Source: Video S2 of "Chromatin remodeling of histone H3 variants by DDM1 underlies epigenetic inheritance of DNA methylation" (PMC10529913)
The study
The authors ask how DDM1, a Snf2-like chromatin remodeler of Arabidopsis thaliana needed for DNA methylation, acts on nucleosomes containing different histone H3 variants. They combine genetics, genomics, cryo-EM, biochemistry and imaging.

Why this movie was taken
It is one of two live recordings of cycling root tip cells made to follow DDM1 and a histone variant through the cell cycle; according to its caption, this one covers the transition from G2 to M phase. The plants carry DDM1-GFP (green) and the histone H3.3 fusion HTR5-RFP (red), each under its own promoter. The colour assignment is inferred from the tags. Single merged panel, 32 frames, confocal (Perkin-Elmer UltraVIEW VoX). Several neighbouring cells are in view. Frame interval, total duration and scale are not given, and no clock or scale bar is visible in the frames supplied. The text does not say whether bleaching was corrected for.

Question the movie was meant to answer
Where are DDM1-GFP and H3.3-RFP in cells passing from G2 into M phase, and does the signal or distribution of either one change?

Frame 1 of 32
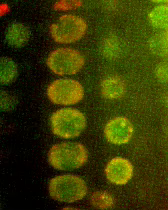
These are dividing cells of an Arabidopsis root tip, stacked in files because daughters stay walled in place after each division. Their DNA is wrapped on nucleosomes, and the H3 variant in each nucleosome matters: H3.1 is loaded mainly during replication, while H3.3 (here HTR5-RFP) can be loaded throughout the cycle and is enriched in transcribed genes (PMC3342937). DDM1 uses ATP to remodel nucleosomes, and other work shows it is needed for DNA methylation and transposon silencing in heterochromatin. The movie asks whether DDM1 and H3.3 stay together, and at what levels, as nuclei leave G2 and chromosomes condense.

At the start, most cells in the central file are in interphase, with smooth, rounded nuclei and no condensed chromosomes or metaphase plates. Both proteins are nuclear and overlap broadly. DDM1 is spread almost evenly from centre to edge, whereas H3.3 is weaker in the centre of many nuclei, so DDM1 stands out there; that centre is probably the large nucleolus, which holds little chromatin. The DDM1-to-H3.3 balance differs between neighbours: one partly visible nucleus at the edge of the view shows almost only H3.3, the one at the end of the central file is H3.3-rich but still contains DDM1, and those in an adjacent file are mostly DDM1. This may reflect cycle stage or cell type, though depth also affects signal. One frame cannot identify G2 cells; later entry into mitosis would.

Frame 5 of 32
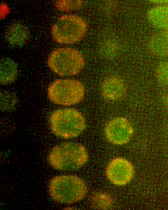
The cells are still in interphase: no nucleus has condensed its chromatin into chromosomes, and every nucleus keeps its rounded outline, so none has visibly entered mitosis. Both proteins stay inside the nuclei. The H3.3-poor regions, probably nucleoli, persist, including one that reaches the nuclear edge in the second-lowest full nucleus of the central file. A small H3.3-rich focus at the edge of the nucleus just above it also remains, which suggests that chromatin organisation is fairly stable over this interval.

DDM1 fades modestly relative to H3.3, so several nuclei now look more dominated by the histone. Because the fading occurs in many neighbouring cells together, GFP bleaching is a more likely cause than synchronous DDM1 loss. Histone H3 is generally held stably in nucleosomes, whereas remodelers often exchange on chromatin, but these images cannot measure exchange. A cell-cycle effect would need one nucleus to diverge from its neighbours.

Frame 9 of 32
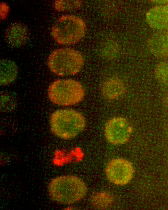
The second-lowest full nucleus of the central file has entered mitosis, so it was probably in late G2 or early prophase when the movie began. Its chromatin first becomes patchy while DDM1 weakens. By the next frame the rounded nuclear outline and nearly all DDM1 signal are gone, and the chromatin then draws together into a compact, irregular chromosome mass, consistent with prometaphase. The nuclear envelope has probably broken down, as it does in the open mitosis of higher plants (PMC6527396), though no envelope marker shows it.

H3.3 stays on the chromosomes and brightens as condensation packs its nucleosomes into less volume; its total signal in the cell stays about the same, so new H3.3 loading is not needed to explain this. DDM1 does not follow. Signal in the nuclear area falls by about two thirds in two frames, while the lower neighbour loses only about a tenth, so bleaching cannot account for it. At the same time a faint, diffuse DDM1 signal appears across the dividing cell, slightly above the cytoplasm beside neighbouring nuclei. At least part of the DDM1 pool has therefore probably spilled into the cytoplasm and been diluted, as many nuclear proteins are in mitosis. The haze is too weak to show that all of it survives, so some degradation remains possible.

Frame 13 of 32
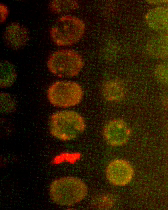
The mitotic cell is now aligning its chromosomes. Over four frames the two-lobed prometaphase mass closes its gaps and flattens into a narrow, slightly tilted bar across the file, consistent with a metaphase plate seen edge-on. Spindle microtubules, unlabelled here, are probably pulling and pushing kinetochores toward the midplane. The plate's orientation predicts separation roughly along the file, which would add a cell to its length.

H3.3 remains strongly concentrated on the chromosomes throughout, as expected for a histone held in nucleosomes. DDM1 does not rebuild on them, so its loss persists through alignment rather than being a brief effect of nuclear breakdown. The faint DDM1 haze in the surrounding cytoplasm lasts into the first half of this interval and then sinks close to the level beside neighbouring nuclei. That fits a dispersed pool, but the haze is now so near background that bleaching, further spreading and slow degradation cannot be told apart.

Neighbouring nuclei stay in interphase and keep DDM1 despite slow, shared fading, probably bleaching. In the nucleus just above, the H3.3-poor region now reaches the nuclear edge, perhaps through nucleolar movement or a small focus shift; it shows no condensation.

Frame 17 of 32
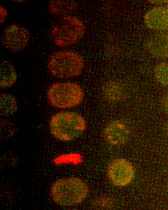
The mitotic cell is holding its chromosomes at metaphase. The H3.3-marked plate smooths its remaining notch into a more even bar and keeps almost the same place and tilt, with no split into two sets. The last chromosomes are probably settling at the midplane under balanced pulls from opposite poles. In other cells, the spindle checkpoint blocks sister separation until every kinetochore is properly attached; a similar wait would explain this pause, though neither spindle nor checkpoint is labelled.

DDM1 stays very low on the aligned chromosomes: only a trace coincides with the plate, about a fifth of the DDM1 in neighbouring nuclei, and this could be leakage from the very strong H3.3 signal. Any DDM1 left in the cytoplasm is barely above the level beside neighbouring nuclei, so this interval adds nothing to the choice between dilution and degradation. The plate's H3.3 signal looks saturated, so small changes in its amount would be missed.

Interphase neighbours keep their rounded nuclei while DDM1, and in several nuclei H3.3, dims further. This shared decline still fits bleaching, with focus shifts possibly contributing. The nucleus just above keeps its H3.3-poor region and shows no mitotic condensation.

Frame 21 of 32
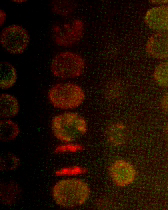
The cell has passed from metaphase into anaphase, and its sister chromosomes now form two sets, one near each end of the cell. The single H3.3-marked plate splits within one frame. The sets move apart fastest over the first two frames and then slow almost to a stop, along the file axis as the plate's orientation predicted. The abrupt split fits separase cutting the cohesin that held sisters together, known from other work, with spindle forces then pulling the sets apart. Projections toward the midzone, probably trailing chromosome arms, draw in until each set is a compact bar, suggesting late anaphase or early telophase.

Both sets carry H3.3, as expected if nucleosomal histone is inherited with the DNA. DDM1 is still undetectable on either, so separation alone does not restore it. No rounded daughter nuclei have formed yet.

Neighbours stay in interphase; some nuclei dim while others in the adjacent file sharpen, so focus drift adds to bleaching.

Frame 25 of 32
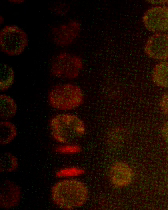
The daughter chromosome sets have finished separating and are now probably in telophase. The distance between them barely changes over these four frames, so poleward movement has essentially ended. Each set loses its lumpy outline, draws in slightly at the ends and becomes a smooth, lens-shaped disc, as expected when chromosomes cluster tightly before a new nuclear envelope encloses them. In other plant cells, a phragmoplast builds the cell plate between the sets at this stage; neither is labelled here.

H3.3 stays on both sets, although its signal softens, first and most in the set nearer the upper neighbour. Early decondensation could contribute, but neighbouring nuclei also dim, so bleaching and focus drift are enough to explain it.

DDM1 has still not visibly returned to either set, so its absence outlasts chromosome movement. It may need rebuilt envelopes and nuclear import, or new synthesis; neither set has yet rounded into an interphase-like nucleus.

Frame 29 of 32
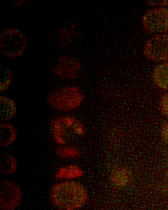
The daughter chromosomes are probably beginning to decondense and form new nuclei in late telophase. The lower set thickens steadily along the file, by about a third, turning from a thin lens into a dome, with no clear change in its width across the file. Its face toward the lower neighbour stays flat, so it swells mainly toward the division midzone. H3.3 loses its solid brightness there and becomes grainier, yet its total in this set hardly drops, so most of the dimming is the same nucleosomes spreading through more volume, with bleaching a small part. A re-forming envelope would fit this rounding but is not labelled.

The upper set blurs, dims and shrinks, probably because it is leaving focus, so its weaker H3.3 need not mean histone loss.

DDM1 is still not clearly detectable on either set, so its return lags behind the first chromatin expansion, though a weak recovery could be hidden by bleaching.

The nucleus above the pair grows patchier in H3.3 as its DDM1 dims. This resembles the earlier mitotic entry, but its outline persists, and bleaching or focus drift could explain it.

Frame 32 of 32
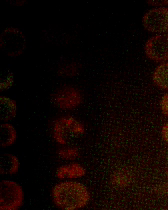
The lower daughter nucleus continues to re-form slowly, probably by loosening its chromatin. Its H3.3 signal becomes grainier and its ends rounder, while a shallow dent appears in the face toward the midzone. It remains much flatter than an interphase nucleus, so recovery is incomplete when the movie ends. The upper set keeps dimming, as do the nuclei farther up the file, while some in the adjacent file hold their signal; focus drift plus bleaching explains this better than histone loss.

DDM1 now begins to come back on the lower set. A faint signal fills its outline, above both the midzone and the cytoplasm, at roughly a third of the level in the lower neighbour. It rises while H3.3 on the same set and DDM1 in the neighbour both fade, so neither leakage from H3.3 nor bleaching explains it. Return to the chromatin while the nucleus is still flat fits import of dispersed DDM1 through a re-forming envelope, though new synthesis is possible. The out-of-focus upper set shows no consistent return.

The patchy nucleus above the pair keeps its outline and H3.3-poor region, and its foci fade rather than condense, weakening the case for mitotic entry.

In this one dividing cell, H3.3 stays with the chromosomes throughout, while DDM1 leaves at mitotic entry and starts to return only as the daughter chromatin expands.

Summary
In these Arabidopsis root tip cells, H3.3 is part of the chromatin, while DDM1 is a remodeler that acts on nucleosomes and can come off them. No frame interval is given, so times are frame numbers. At frame 1, most nuclei are in interphase and contain both proteins. One cell in the central file then divides. Between frames 5 and 9 its chromatin becomes patchy, its rounded nucleus disappears and nuclear DDM1 is lost, leaving a faint haze in the cytoplasm, while H3.3 concentrates on the condensing chromosomes. The chromosomes align by frame 13 and hold as a metaphase plate at frame 17. Sister sets separate along the file before frame 21, probably after cohesin cleavage, and lie as compact discs by frame 25. By frame 29 the lower set has thickened, probably as chromatin decondenses, and by frames 30–32 a weak DDM1 signal reappears on it. Interphase neighbours dim more gradually, consistent with bleaching plus focus drift.

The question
The movie answers this largely, for one cell. Before division, DDM1 and H3.3 share the nucleus (frames 1 and 5). As the cell enters mitosis, DDM1 falls to trace or undetectable levels on chromosomes, while H3.3 stays and looks brighter through condensation, with little change in its total (frame 9). The difference persists at metaphase and after separation (frames 17 and 25). Interphase neighbours that keep DDM1 at frame 9 argue against bleaching as the cause of the abrupt loss, and the brief cytoplasmic haze favours dispersal for at least part of the pool. DDM1 starts to return to one daughter at the end (frame 32). However, only one division is followed clearly, G2 is inferred from later mitotic entry, and H3.3 saturation at metaphase limits measurement of its amount. Some degradation of DDM1 cannot be excluded.

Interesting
1. DDM1 becomes detectable on the lower daughter only after its chromatin has begun to expand (thicker by frame 29, DDM1 by frames 30–32). Chromatin may reopen before remodeling resumes. In the companion recording of M to G1, DDM1 also reappears in daughters that are still flat, some frames after separation. Confidence in the return is moderate and in its exact timing low, because bleaching could hide earlier weak recovery. Longer, low-dose imaging with a nuclear-envelope marker could time it; photoconvertible DDM1 could distinguish re-import of old protein from new synthesis.

2. DDM1 signal fills the H3.3-poor nuclear centre about as strongly as the rest of the nucleus in several interphase cells (frame 1). It could be a mobile pool not bound to H3.3 chromatin, possibly in the nucleolus. I am fairly sure of the pattern but not of its location. A fibrillarin marker and FRAP would test this.

3. Neighbouring nuclei differ in DDM1-to-H3.3 balance, and one at the edge of the view shows almost only H3.3 (frame 1). This could reflect cycle stage, cell type or, for the edge nucleus, unseen mitosis. Confidence is low because depth affects signal. Three-dimensional ratio imaging with S- and G2-phase reporters would help.

